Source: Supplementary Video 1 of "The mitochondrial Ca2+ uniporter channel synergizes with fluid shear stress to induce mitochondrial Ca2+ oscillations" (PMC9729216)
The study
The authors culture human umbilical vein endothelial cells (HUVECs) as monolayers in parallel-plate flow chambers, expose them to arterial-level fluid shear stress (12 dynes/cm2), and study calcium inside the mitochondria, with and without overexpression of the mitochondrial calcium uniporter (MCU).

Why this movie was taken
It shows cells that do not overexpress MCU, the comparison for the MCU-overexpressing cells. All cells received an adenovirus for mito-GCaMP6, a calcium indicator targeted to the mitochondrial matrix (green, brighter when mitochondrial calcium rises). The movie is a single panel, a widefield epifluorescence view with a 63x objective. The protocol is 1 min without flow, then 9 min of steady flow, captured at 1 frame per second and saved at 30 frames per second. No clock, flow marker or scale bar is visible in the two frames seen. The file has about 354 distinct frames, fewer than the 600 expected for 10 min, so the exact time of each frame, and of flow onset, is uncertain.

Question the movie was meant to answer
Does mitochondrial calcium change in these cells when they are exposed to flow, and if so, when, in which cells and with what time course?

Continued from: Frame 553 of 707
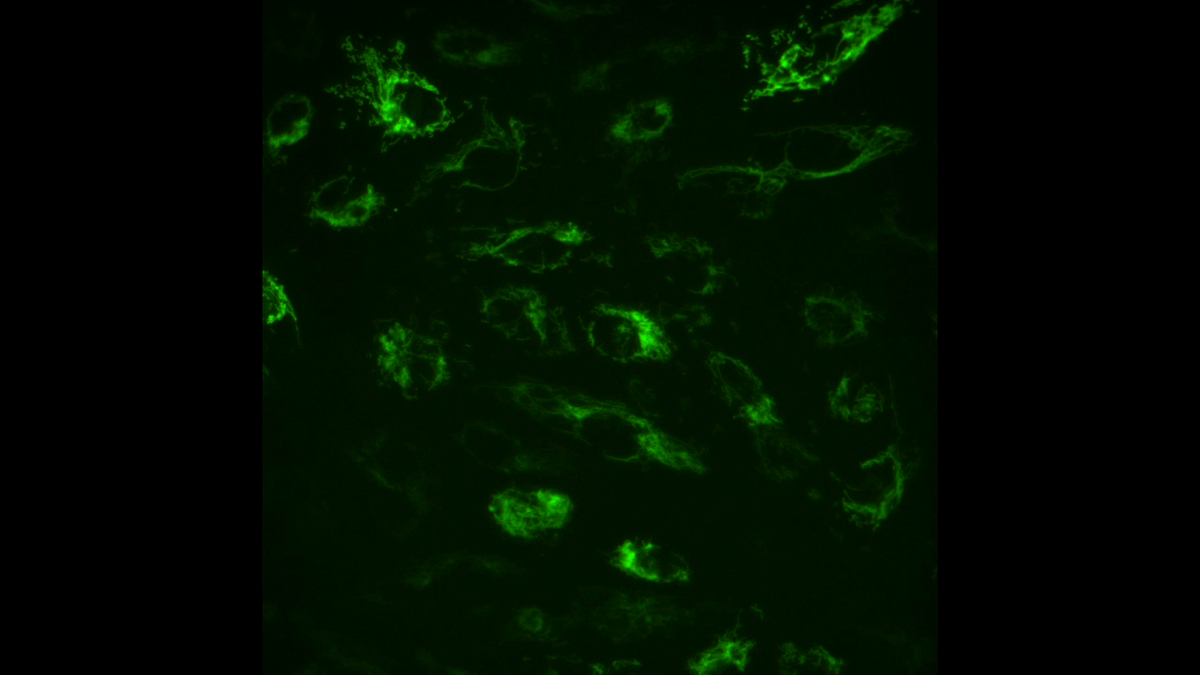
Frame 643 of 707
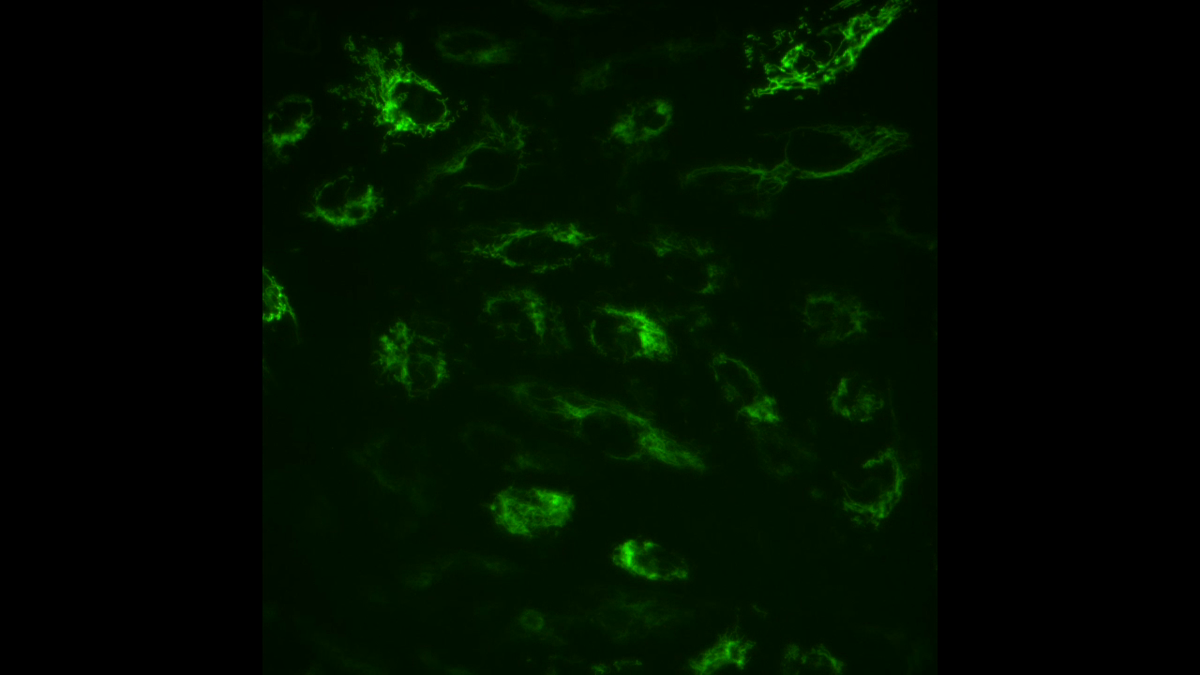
Mitochondrial calcium shows no late response: if the file spans the protocol, these cells are now about eight minutes into flow, and none gives its own mito-GCaMP6 peak, oscillation or wave. Many networks instead dim slightly and together, including the dense cap-like one, while bright and dim neighbours keep their ranking. Slow efflux through sodium–calcium exchange could contribute, but bleaching or focus drift is at least as likely. Thin outlying strands fade most while tubules in the bright cell with many short pieces sharpen, which favours focus moving back up.

Remodelling continues at a slow pace. In the elongated network that had frayed just above the middle of the monolayer, the strands follow the nuclear edge more closely as the outer ones fade, probably through transport along microtubules, though focus may exaggerate it. No cell newly contracts, and long tubules persist beside short ones, so flow, if on, is causing no visible swelling or general fragmentation of the kind calcium overload can produce.

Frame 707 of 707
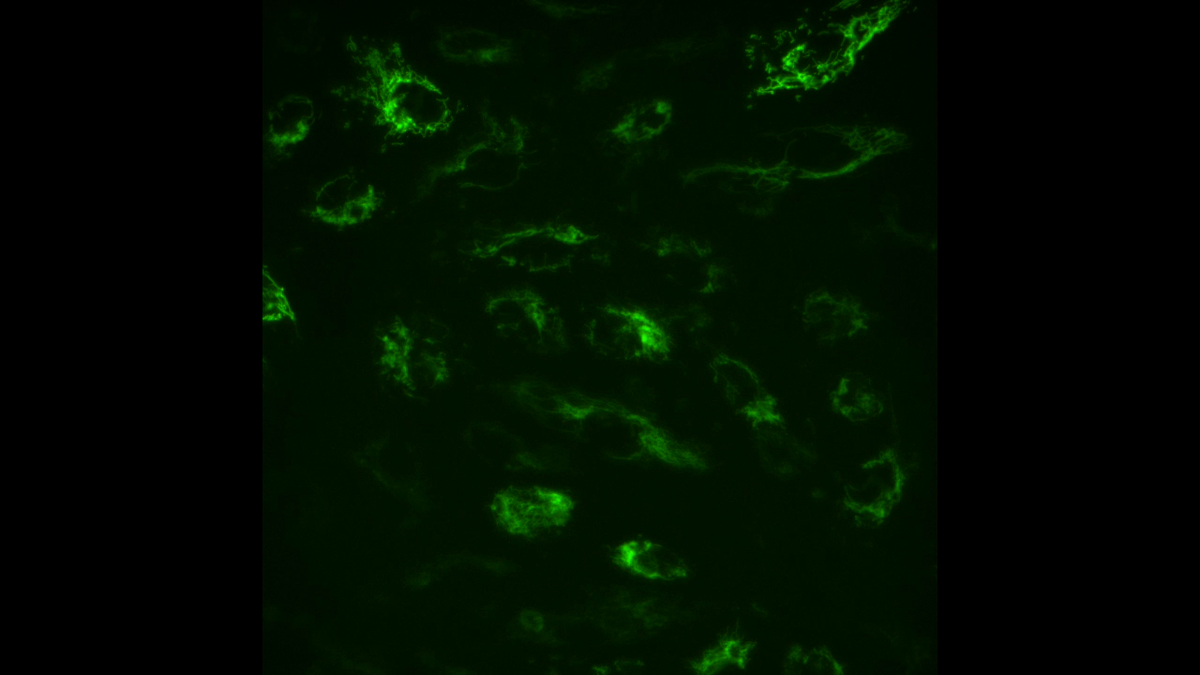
The endothelial cells end the recording with no late mitochondrial calcium response: over the last 30–55 s or so, the only distinct signal is a flicker of a few percent in the strand curling round the nucleus of one dim cell, and no wave or repeated oscillation appears. Most networks dim by another 3% or so together, which bleaching could explain as well as slow calcium efflux.

What changes is network shape. In the elongated network just above the middle, strands on one side of the nucleus straighten and bundle, while those on the other side thin into a broken line. In a clustered cell nearby, the mitochondria part into a dense column and a fainter patch as the links around one side fade. Microtubule transport and fission could both contribute, though tubules leaving focus would look similar.

Across the movie, the only shared rise was the abrupt twofold step near expected flow onset. It was too uniform and immediate to be read safely as calcium, and refocusing did not cause it. About 30% of that level has faded by the end in a typical cell. Against it stand one slow transient soon after the step and scattered flashes of a few seconds in a few cells, so native MCU, if it is answering flow here, does so weakly and cell by cell.

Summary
In endothelium generally, shear can raise cytosolic calcium through Piezo1, ATP–purinergic signalling and ER release. MCU then draws calcium into the negatively charged matrix, and sodium–calcium exchange extrudes it. These HUVECs have only native MCU, and mito-GCaMP6 reports their matrix calcium.

Times assume the file spans 10 min evenly; they would be shorter if each distinct frame is 1 s. The cells hold a steady baseline to frame 59 (about 50 s). At frame 61, near expected flow onset, almost all networks step up about twofold together. One dim cell then gives its own slow transient, rising by a further quarter and peaking at frame 87 (about 1.2 min). After about frame 110 a few cells flash for some seconds by 4–13%, most often one mitochondrial bundle, while the typical cell fades to about 70% of its post-step level by frame 707 (10 min), still about 1.5 times its starting level.

One cell compacts, mainly between frames 203 and 283 (about 2.9–4 min), and stays compact. Other networks remodel locally, without general swelling or fragmentation.

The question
The movie answers partly. Cell-by-cell responses exist but are few and small: one clear slow transient among 32 measured cells, and brief flashes in a handful. The same search in the companion movie of MCU-overexpressing cells finds over a hundred peaks in 26 of 32 cells, often larger and repeated, against 25 small ones in 12 cells here, some at the noise limit. None was found before the step, but that period is too short and dim to prove that flow triggers the flashes.

Whether flow also produces a shared, sustained rise remains open. Focus does not explain the step, since sharpness is the same before and just after it. However, nearly all cells rise by a similar factor at once, the spaces between cells brighten too, and the MCU movie has a median step of about the same size at the same frame. A change of exposure or display where two recordings join is therefore the simplest reading. The later shared dimming could be bleaching or efflux, and is not just focus, because it continues while tubules sharpen. The MCU movie fades similarly. Acquisition settings and a no-flow control are needed.

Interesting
The long bundle in the brightest cell with many short mitochondria flashes repeatedly (clearest at frames 115, 145 and 307), while the cluster across the nucleus stays nearly silent and flashes on its own at frame 511. I am confident of the flashes, less so of their cause. They may be calcium pulses or pH flashes, since GCaMP6m is pH-sensitive (PMC11554577). The cluster and bundle may be separate networks or two cells. A matrix pH sensor, a membrane label and MCU knockdown would test this.

One cell beside the two bright elongated cells compacts while its neighbours keep their shape (frames 193, 283), without a calcium peak of its own. I am confident its mitochondria condense lastingly, less so that the whole cell contracts. It may mean local actomyosin tension or weakened adhesion. Membrane and VE-cadherin labels, no-flow controls and Rho kinase inhibition would test this.

In the cell with the dense, cap-like network, mitochondria surround a partly clear nuclear space at frame 103 but cover most of it by frame 283, and still do at frame 707. They may have moved over the nucleus, or the nucleus may have shifted. I am moderately unsure because focus contributes; z-stacks with nuclear and microtubule labels would decide.

